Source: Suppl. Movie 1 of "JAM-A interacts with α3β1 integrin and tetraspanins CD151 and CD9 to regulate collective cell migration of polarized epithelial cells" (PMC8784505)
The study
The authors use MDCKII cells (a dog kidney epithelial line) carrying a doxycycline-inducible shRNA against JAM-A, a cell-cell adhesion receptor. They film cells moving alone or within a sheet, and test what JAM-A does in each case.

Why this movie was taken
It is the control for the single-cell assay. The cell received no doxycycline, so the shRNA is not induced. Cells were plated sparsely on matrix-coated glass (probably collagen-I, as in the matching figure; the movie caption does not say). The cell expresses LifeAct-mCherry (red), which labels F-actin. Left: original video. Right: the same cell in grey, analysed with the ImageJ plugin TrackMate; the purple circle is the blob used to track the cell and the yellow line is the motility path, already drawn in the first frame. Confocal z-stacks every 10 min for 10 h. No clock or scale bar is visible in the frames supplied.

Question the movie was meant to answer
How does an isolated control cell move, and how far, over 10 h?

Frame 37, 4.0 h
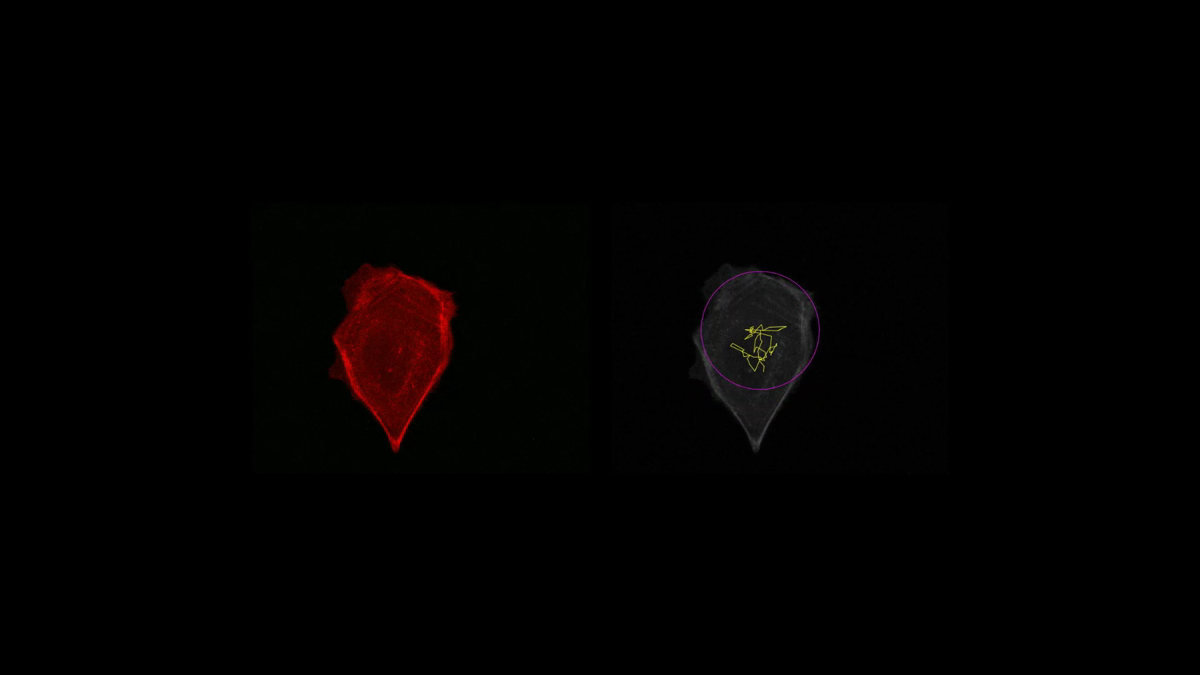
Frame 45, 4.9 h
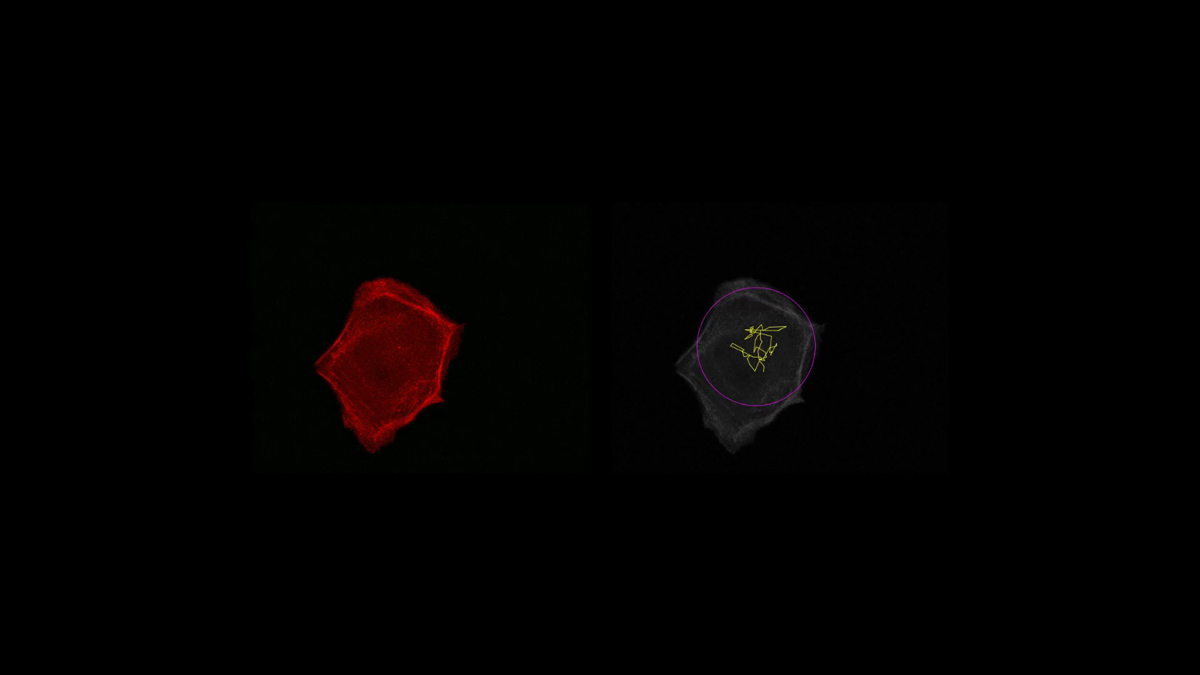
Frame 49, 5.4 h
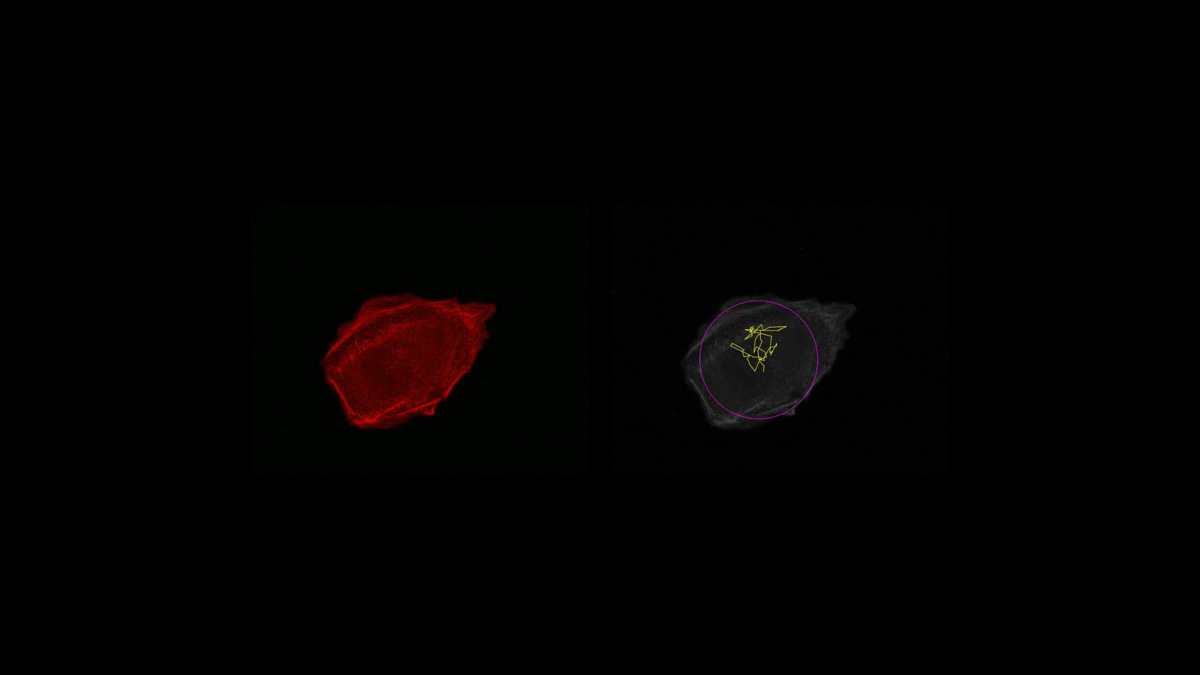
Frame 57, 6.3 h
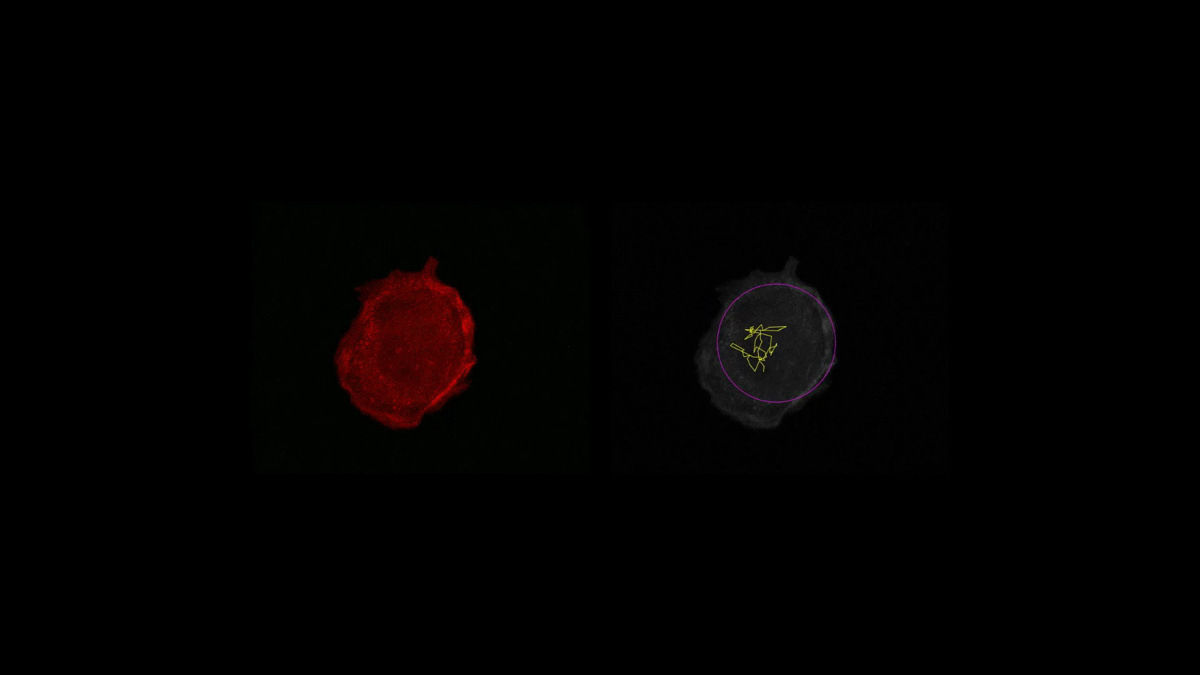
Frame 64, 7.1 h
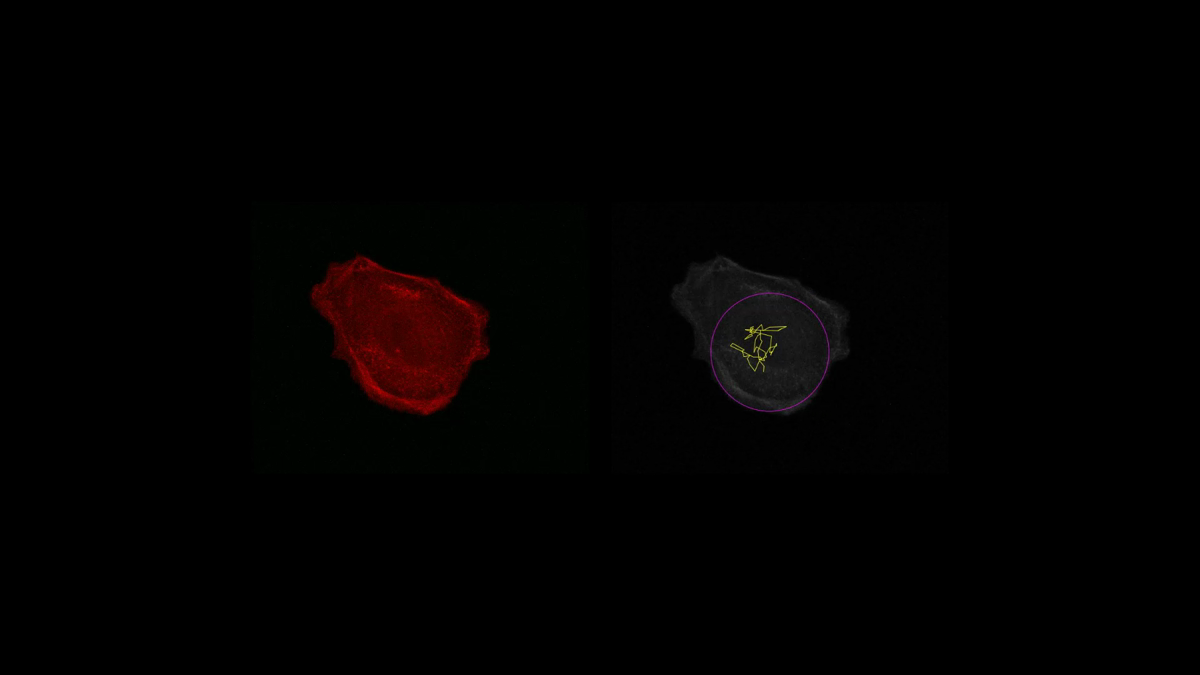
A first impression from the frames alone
A granular, worm-like F-actin collar forms around the cell centre and changes position. In the frames: the interior is fairly smooth before about 3.5 h. A faint outline surrounds the dim region at 3.7-4.0 h, and a dotted line lies beside it at 4.3 h. From about 5.1 h coarse, speckled actin bands partly encircle it. The bright sector changes: upper flank at 5.4-5.6 h, one side at 6.2-6.9 h, upper flank again by 7.4 h, both flanks by 9.1 h. At 9.1-9.4 h a smoother, darker zone separates this collar from the marginal cable, so it is not simply a cable pushed inward. Known: microvilli, microridges or dorsal ruffles can look like this in projected actin images. Inference: the isolated cell may be organising a central dorsal domain, perhaps an early apical-like cap, as it flattens. A sloping shoulder of the thick cell body could give a similar band by projection. The notes treat this texture mainly as cable debris.

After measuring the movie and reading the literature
Lone kidney cell grows inner granular actin ring
In the one isolated control kidney cell filmed, the strong actin cable at the edge faded over ten hours while a speckled, incomplete actin ring appeared further in; its height in the cell and its cause could not be tested.

What could not be tested comes first: the height of the structure, its molecular identity and its cause. No side view, volume dye, apical marker or second isolated control cell is available, so everything below concerns one cell.

That cell changes its actin layout. For the first three hours most F-actin lies in a bright cable at the margin, around a dimmer interior that already holds scattered puncta. From about 5 h, and clearly after 8 h, the cable thins and a speckled, often incomplete band lies further in, with a dark zone between. The file has 60 distinct images and almost no saturation. The band-to-gap ratio rises from 1.00 to 1.30 and exceeds 1.05 in 0 of 30 images before 5 h and 9 of 9 after 8.5 h. In frame 82 the band reaches 128 against 59-82 inside and 41 in the gap.

Several results go against the first reading. Fine granularity hardly rises; the speckles gather rather than appear. The reported order of bright sectors is only partly reproduced. The band-to-gap ratio is not specific: the JAM-A-depleted cell passes in 29 of 60 images without a visible speckled ring.

I favour a granular dorsal cortex on the shoulder of a flattening cell, at about 50%. The cell spreads from about 12,500 to 20,700 px with only 25% more signal, and the band is brighter than the cytoplasm inside it, which volume alone should not give. However, spread area and time cannot be separated.

The main rival is actin gathered by retraction. After 5 h the interior is brighter in sectors that recently retracted, in 28 of 30 images (mean partial rho -0.40, null SD 0.06), but not before 3.5 h. The link is absent in the depleted cell (+0.04), and earlier cable brightness predicts the band only weakly. Retraction could also steepen the shoulder, so this does not identify a cause. Vesicular mCherry remains possible. Nothing here shows a JAM-A effect, since the two cells also differ in fluorophore and shape.

The paper uses this assay for migration speed; Fig. 1 and supplements S1-S2 show no such collar. The nearest paper I opened describes punctate apical actin at microvilli in transfected, fixed MDCK cells (PMC1796660). A 2005 pre-apical domain paper could not be opened and may lessen the novelty. What remains is a modest live case of a probably known kind. Side views with ezrin, podocalyxin and a volume dye in more lone cells would settle it.

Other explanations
1. Actin gathered by edge retraction (contractile, or collapsed cable or lamella), about 30%. For: after 5 h inner peak intensity is higher in sectors whose edge recently retracted: mean partial rho -0.40 (shift-null SD 0.06), negative in 28 of 30 images; raw -0.48, 29 of 30. Before 3.5 h it is absent or opposite (+0.22 partial, -0.01 raw). Against: absent in the depleted cell (+0.04 partial, +0.21 raw at 5-10 h); the earlier cable predicts the band only weakly (0.13-0.20, null SD about 0.07); late bands are separated from the cable. The test was post hoc, one cell, successive images overlap, and a steeper shoulder on the retracting side would give the same sign.
2. Vesicles, endosomes or lysosomes with mCherry, about 10%. For: puncta from the start; mCherry released from a lysosomal fusion is reported (PMC3931630, abstract only). Against: sharp linear band at frames 81-82; puncta also in the EGFP cell.
3. Thickness or nuclear exclusion only, about 10%. For: band/core is already 1.20 at 0-1.2 h, and band/gap above 1.05 occurs in the depleted cell without a visible ring. Against: late band exceeds non-nuclear cytoplasm (p95/median 1.16 to 1.37) and the gap.
4. Artefact: saturation and bleaching excluded; slow focus change not excluded.

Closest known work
Nearest OPENED: PMC1796660 (podocalyxin induces microvilli), passages read. Same: MDCK cells with punctate F-actin at the apical surface where microvilli form; it cites a pre-apical domain in MDCK. Differs: podocalyxin-transfected, fixed cells, no lone-cell time course, no ring. Left as new: a live, gradual appearance of an inner granular actin band while the marginal cable fades in one contact-free cell.
PMC8016639 (gp135-GFP MDCK), passages read: only abstract and references matched; no lone-cell collar found.
PMC2171597 (Meder et al. 2005, pre-apical domain in MDCK): tried to open, not in the open collection. A lead only; it may already describe such a domain in lone cells.
PMC5400502 (ezrin/LOK and apical microvilli) and PMC5054848 (AFM of microvilli on living cells): abstracts only.
PMC3931630 (mCherry in lysosomes): abstract only.
All ten searches used; they cover PMC titles and abstracts only.

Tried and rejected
Ray-based ring coverage: early cables counted as interior peaks, coverage 0.60 before 3.5 h; replaced by distance profiles. Band/gap as a specific collar detector: rejected, 29 of 60 depleted-cell images pass it. A new granular texture: CV hardly moved. Steady rotation: bright angle jumps irregularly. Separating spread area from time: partials 0.25 and 0.38, undecided. Texture persistence: too low at 10 min to tell vesicles from microvilli. Zone mean versus edge motion was sensitive to the lamella entering the annulus; repeated with peak intensity. Depleted cell as negative control: confounded. Checks failed with code errors and gave no results.

